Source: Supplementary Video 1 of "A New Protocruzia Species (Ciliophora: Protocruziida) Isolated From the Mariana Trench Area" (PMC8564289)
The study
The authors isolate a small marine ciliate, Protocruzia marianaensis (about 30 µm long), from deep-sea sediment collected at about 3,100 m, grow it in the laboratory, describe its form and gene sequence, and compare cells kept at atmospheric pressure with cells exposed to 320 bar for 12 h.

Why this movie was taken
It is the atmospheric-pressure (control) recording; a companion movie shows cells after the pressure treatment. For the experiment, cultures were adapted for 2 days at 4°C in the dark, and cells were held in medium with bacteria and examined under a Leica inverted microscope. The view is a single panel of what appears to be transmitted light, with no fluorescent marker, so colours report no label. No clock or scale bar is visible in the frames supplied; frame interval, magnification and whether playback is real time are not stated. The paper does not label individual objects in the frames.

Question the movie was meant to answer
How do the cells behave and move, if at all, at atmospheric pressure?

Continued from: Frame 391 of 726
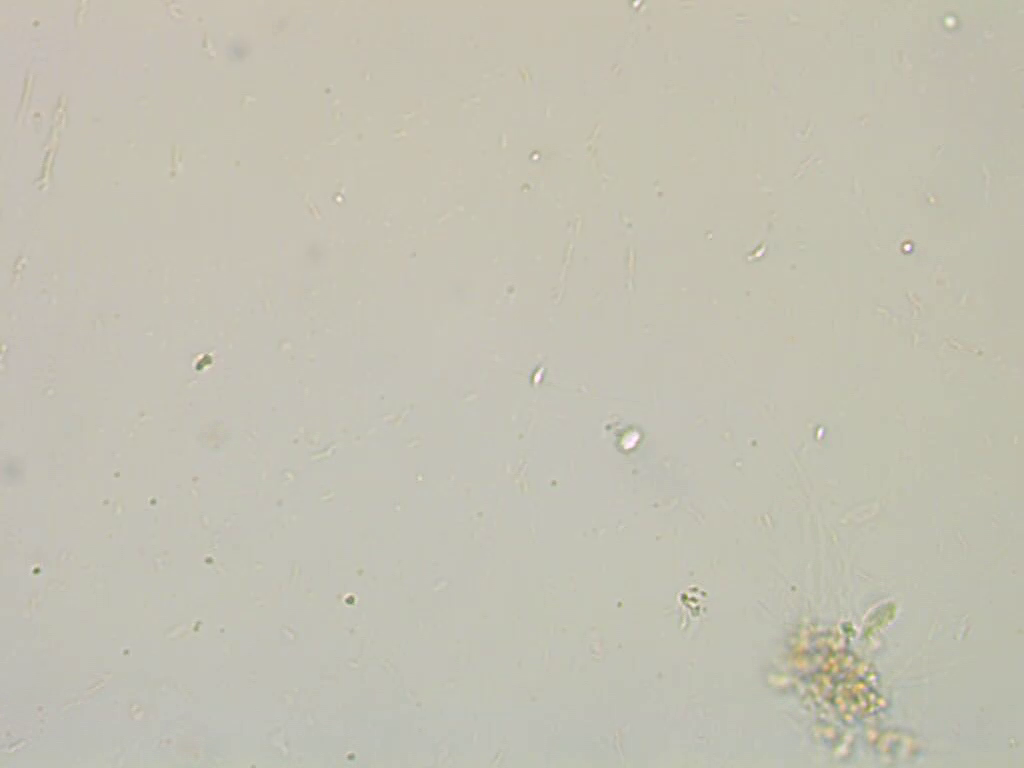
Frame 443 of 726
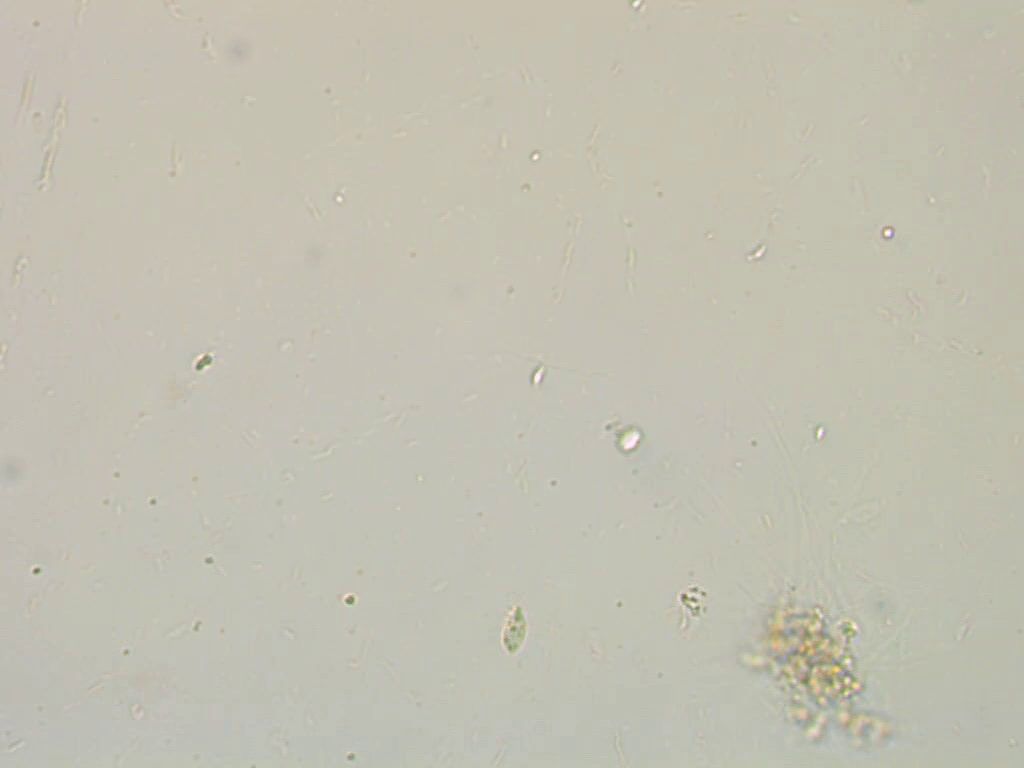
The *Protocruzia* cell that had reached the granular clump does not stop there. It runs straight across the clump, partly hidden while it passes, emerges on the far side with its outline intact, and is gone through the lower edge within the first fifth of the interval. It covers nearly three body lengths on the way, about a third of a body length per frame, which is ordinary cruising speed. The clump therefore neither trapped nor visibly slowed it, and prolonged grazing on this visit is excluded; swallowing a few bacteria in passing is not. Passing in fairly sharp focus through the clump's outline suggests that the two lie at least partly at different heights, with the cell probably sliding beneath loose material along the surface.

The clump keeps creeping about half a body length, in step with the refractile sphere, while a second small sphere drifts out of view. It also slides past a fixed round particle at its border. This steady drift goes on after the cell has left, which favours weak flow over cells tugging at the clump.

No cell is then seen until late in the interval, when one swims in across the lower edge, pointed end first, intact, tapered and granular. Roaming by sparse, healthy-looking cells still fits best.

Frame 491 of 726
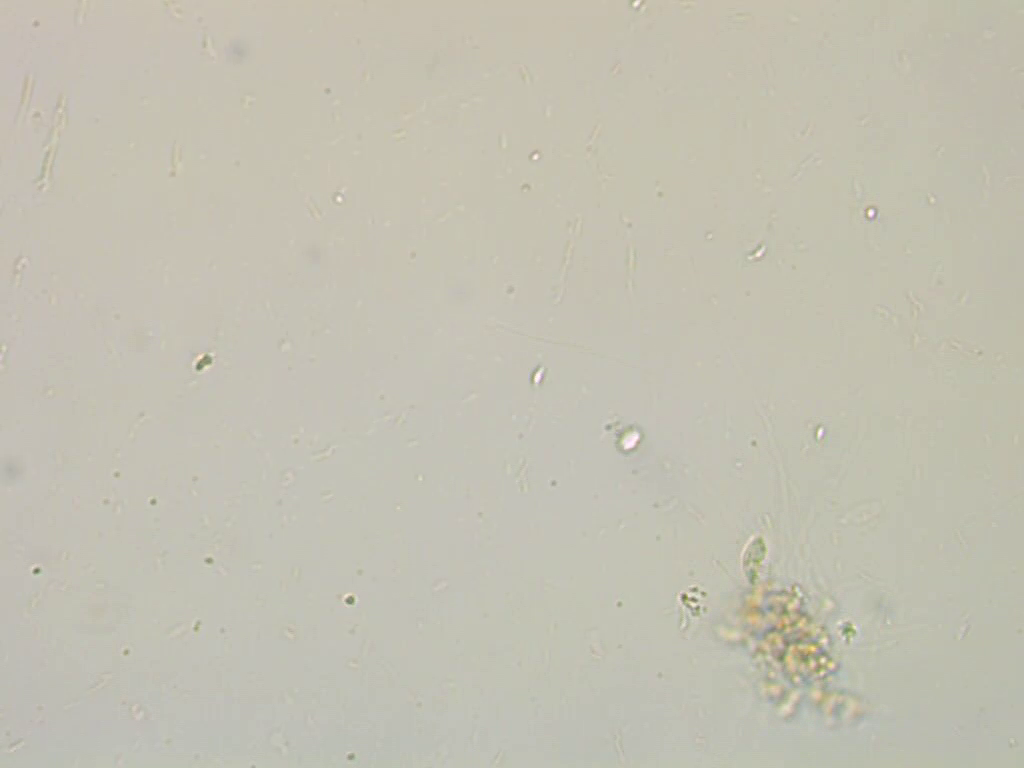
The *Protocruzia* cell that came in from the lower edge makes a U-turn in mid-field and swims to the granular clump. It leads with its pointed end, with the ciliary fringe on its left as viewed, and passes close beside or over the bright body without stopping or moving it.

The cell then turns clockwise through about 170°. The turn begins as a slowing arc and sharpens into a pivot almost on the spot, where the axis swings by roughly 70° within a few frames while forward progress falls nearly to zero. Any backward slip is within a tenth of a body length, so ciliary reversal, if it happens, is partial or very brief. Full speed returns within a few frames. Here too the near-stop turns the cell away from its fringed side, as in the earlier pivots, and no obstacle is visible at the pivot. A spontaneous change in beat on part of the body is therefore as likely as a response to contact.

It ends with its front against or over the clump's border. This is the second such visit; bacterial cues could have guided the turn, but chance remains possible, and feeding is not shown. The clump creeps half a body length in step with the sphere, leaving the round particle at its former border behind, as weak flow would do.

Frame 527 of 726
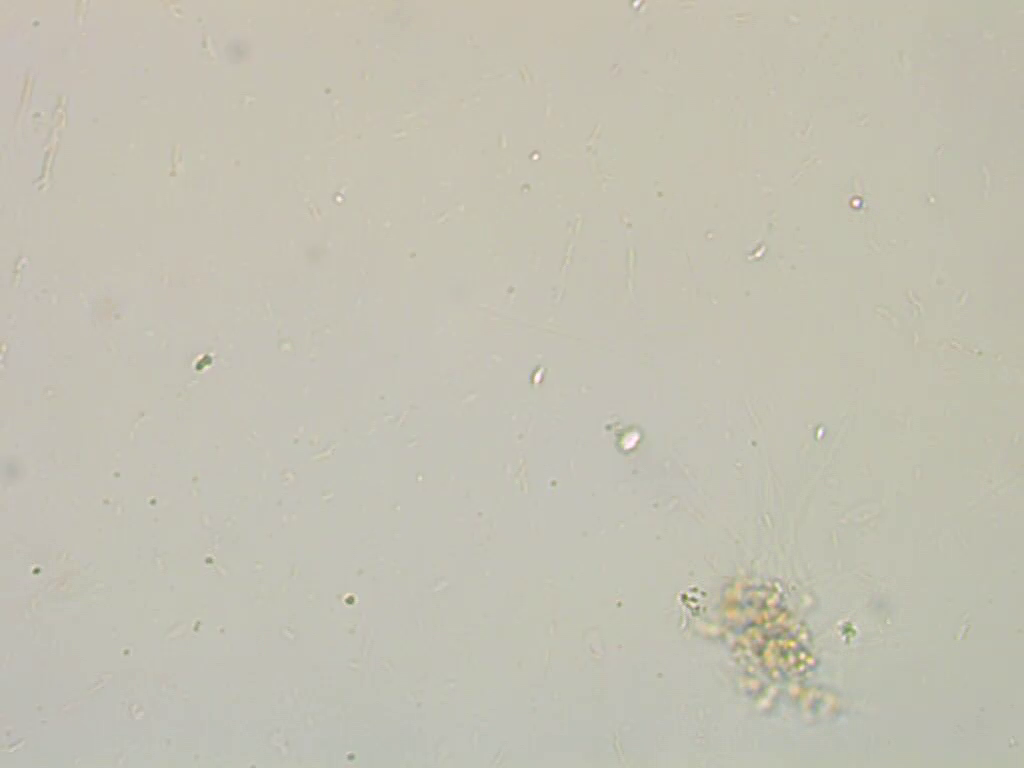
The *Protocruzia* cell does not stop to feed. It swims past or over the clump's border and leaves, so this contact looks like a pass-by rather than a grazing visit. From the clump's near end it runs along the flank, between the clump and the small granular cluster, covering about two body lengths per equal stretch, and reaches the lower edge within the first third of the interval. Its pointed end still leads, so the ciliary beat kept its forward direction through the encounter, with no backing up seen. A pause too brief to catch, or a quick intake of bacteria in passing, cannot be excluded. This weakens my suggestion that bacterial cues steered its earlier U-turn.

No cell is seen afterward, yet the clump keeps creeping, by about half a body length in all, and the sphere drifts broadly the same way. The clump's motion therefore does not depend on a visible ciliate, which favours weak flow, though hidden cells beneath it remain possible.

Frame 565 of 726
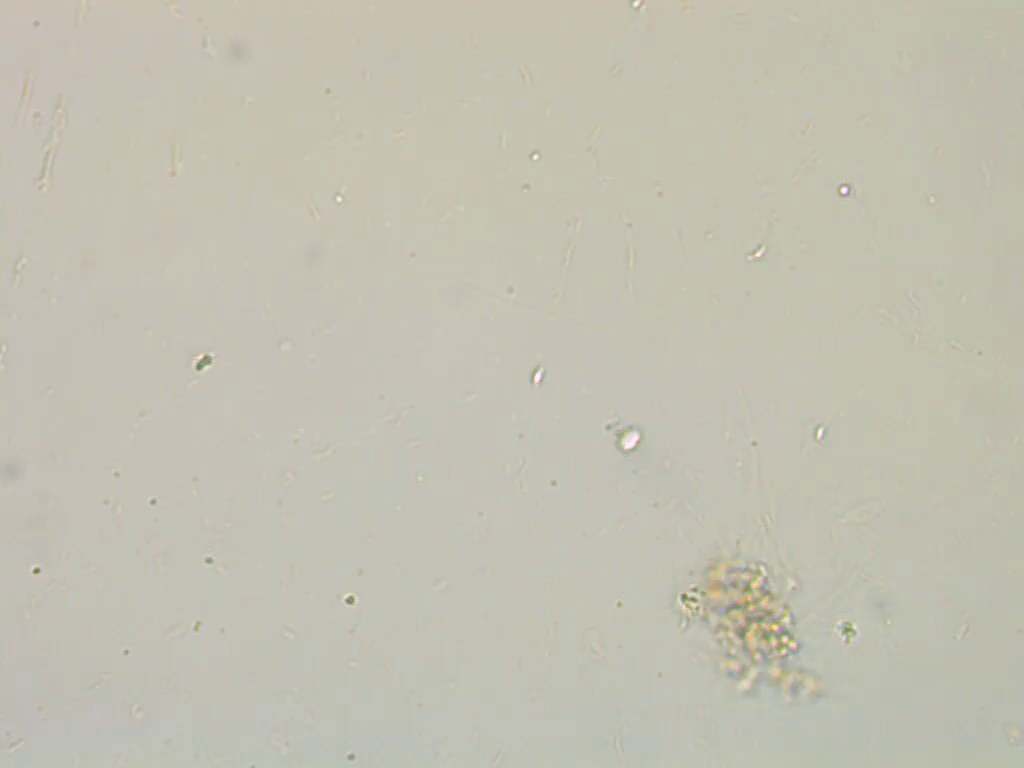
At least one *Protocruzia* cell is still active nearby, but cells only skirt the area. The front of one noses in over the left margin about a third of the way through the interval. Its dark pointed tip enters, swings sharply clockwise, and withdraws within about six frames. Pale, coarse structure lies on the side of the front that bore the ciliary fringe in earlier cells, so the swing is again away from that side. This is probably another sharp pivot made at the edge, though most of the body is hidden and a brief backward slip cannot be excluded. Moments later a sliver of a cell clips the lower corner on the same side. It lies much too far off to be the same cell at usual cruising speeds, so it is probably a second one. The rest of the interval has no recognisable ciliate, fitting sparse, roaming cells.

The granular clump keeps creeping without one, by about half a body length, until its border meets the small granular cluster, which stays put and is probably attached. The clump keeps its overall shape, so nothing suggests cells breaking it up from below. The sphere drifts in a similar direction but slightly less far, still consistent with weak flow, whose speed probably varies with height above the surface.

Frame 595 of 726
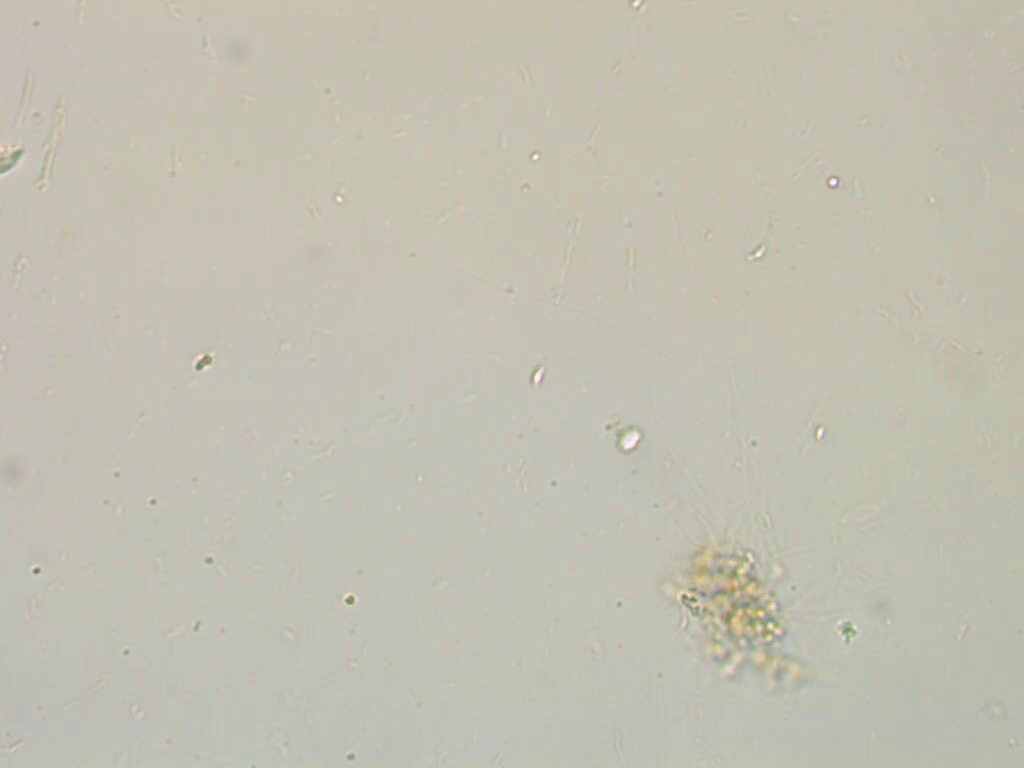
A *Protocruzia* cell is again active at the margin. No ciliate is recognisable for most of the interval, then one tapered, granular end appears at the left edge in the last view. Its narrow end points into the field, so by the earlier pattern it is probably swimming in. It could be the cell that clipped this edge before, but one partial position cannot settle identity or heading.

The granular clump creeps less than half a body length and now overlaps the small granular cluster, which stays put. The cluster did not stop it, so the clump probably lies at least partly at another height.

Fine, straight filaments radiate from the clump and appear to shift with it. They may be filamentous bacteria, or thin pseudopodia of another protist buried in the debris, which could haul the clump along. That possibility weakens my preference for weak flow, although the sphere's similar, smaller drift still supports it.

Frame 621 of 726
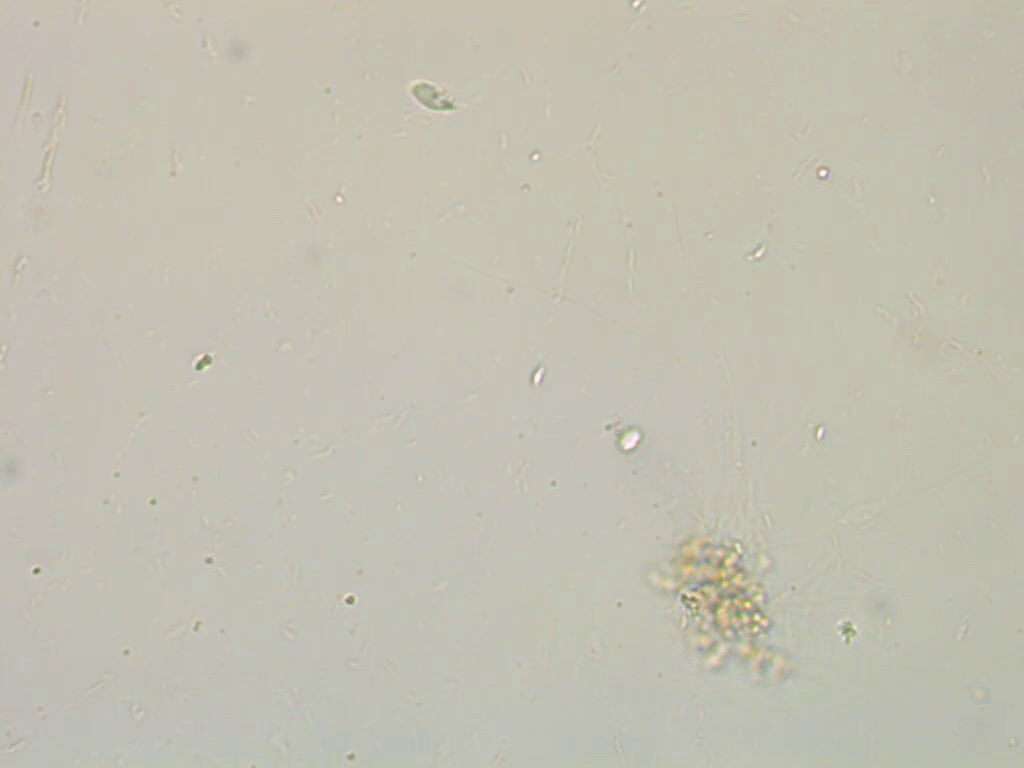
The *Protocruzia* cell at the left margin was indeed entering, and it swims across the upper field in a sustained forward run. Its narrow, pointed end leads throughout, confirming the heading I inferred. After a modest first advance it covers about three body lengths in the next stretch, then slows to just over one as its path bends clockwise by roughly 50°, and recovers to nearly two once past the bend. Slowing in a turn has now recurred, so steering probably costs thrust, as it would if cilia beat unevenly across the body. Some of the early jump could be uneven video timing. No backing up is seen.

The clump creeps about a quarter to a third of a body length, closely matched in direction and distance by the sphere and by a blurred round body near the opposite margin. That distant third tracer restores weak flow as the best explanation and weakens my idea of pseudopodial hauling; the filaments simply travel with the clump.

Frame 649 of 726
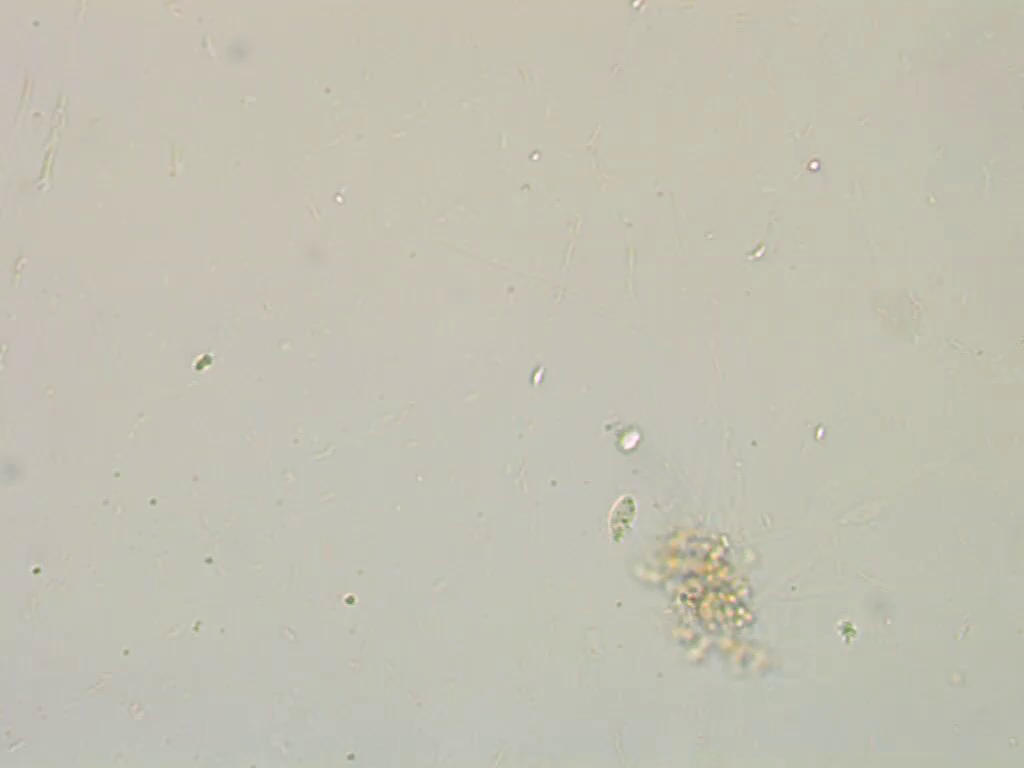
The *Protocruzia* cell turns toward the middle of the field, speeds up, then slows as it passes the bright body and comes alongside the granular clump. Its pointed end leads throughout and its heading swings clockwise by about 80–90° overall. It covers little more than one body length per stretch during the early bend, over two on the straighter run, and about one at the end. This repeats the link between turning and slowing, and another clockwise turn modestly supports a bias that cells can override.

The cell crosses or brushes the bright body without moving it, stopping or backing up. The last slowing follows that encounter and accompanies a slight turn away from the clump, so contact, surface drag or the clump's filaments could contribute. A gentle, graded change in ciliary beat would explain it without full reversal. Ending less than a body length from the clump, the cell shows neither attraction nor feeding.

The clump, sphere and distant blurred body still creep in a shared direction, as weak flow would produce.

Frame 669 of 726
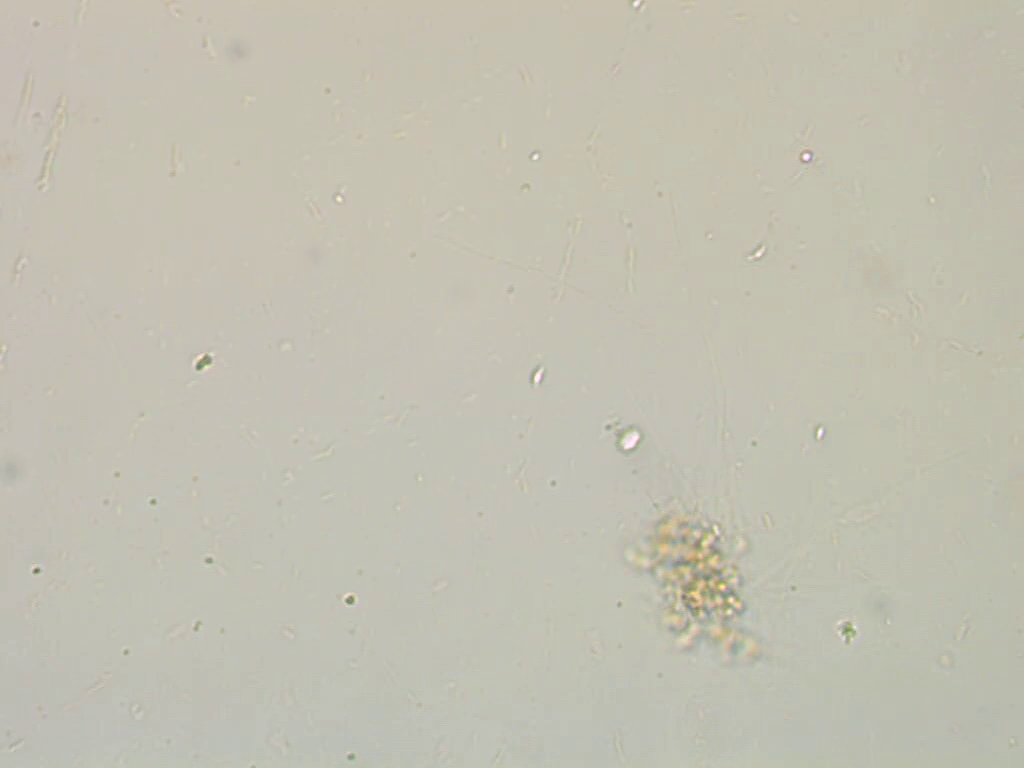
The *Protocruzia* cell leaves the granular clump without feeding visibly. It finishes its slowing with a clockwise bend of about 30°, away from the clump, and then swims a nearly straight course out through the lower edge. During the bend it advances only about a third of a body length in two frames. Once the path straightens it doubles its pace, and it then holds a fairly steady two thirds to nearly nine tenths of a body length per two frames until it leaves, the same end leading and no backing up seen.

The slow phase therefore coincides with the turn and ends with it, which supports the link between steering and lost thrust: cilia beating unevenly across the body would swing the cell while pushing it forward less. The turn is again clockwise, like the other slow turns. Drag from the surface or from the clump's filaments could add to the slowing, but the recovery within a few frames argues against any lasting effect of the earlier brush with the bright body.

The clump and sphere creep about a quarter of a body length or less in a shared direction, even as the cell swims the opposite way, as weak flow would predict.

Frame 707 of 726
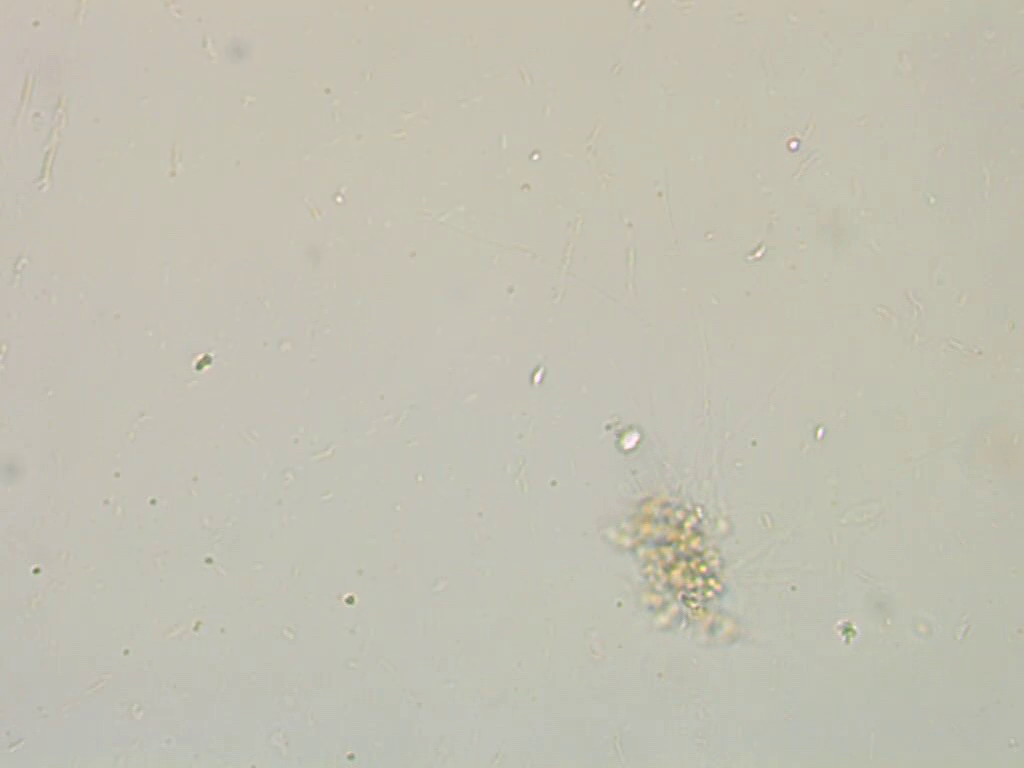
No *Protocruzia* cell is recognisable anywhere in this interval, and the one that swam out through the lower edge does not come back. Its quick exit and this empty stretch fit sparse, roaming cells, and give no evidence that cells stopped swimming or burst.

With no visible ciliate, the granular clump keeps creeping steadily, by a little under half a body length, without visibly changing its overall shape. The sphere moves the same way but only about a quarter of a body length. A blurred round body beside the small granular cluster goes farther, and a fainter, more strongly defocused one probably farther still. Sharp particles attached to the surface do not move. Faster drift in more defocused objects is what weak flow over a surface would produce if they lie higher up, and hauling by the clump's filaments cannot easily explain those separate tracers. The filaments now reach close to the bright body, which stays put, so they show no sign of pulling on it.

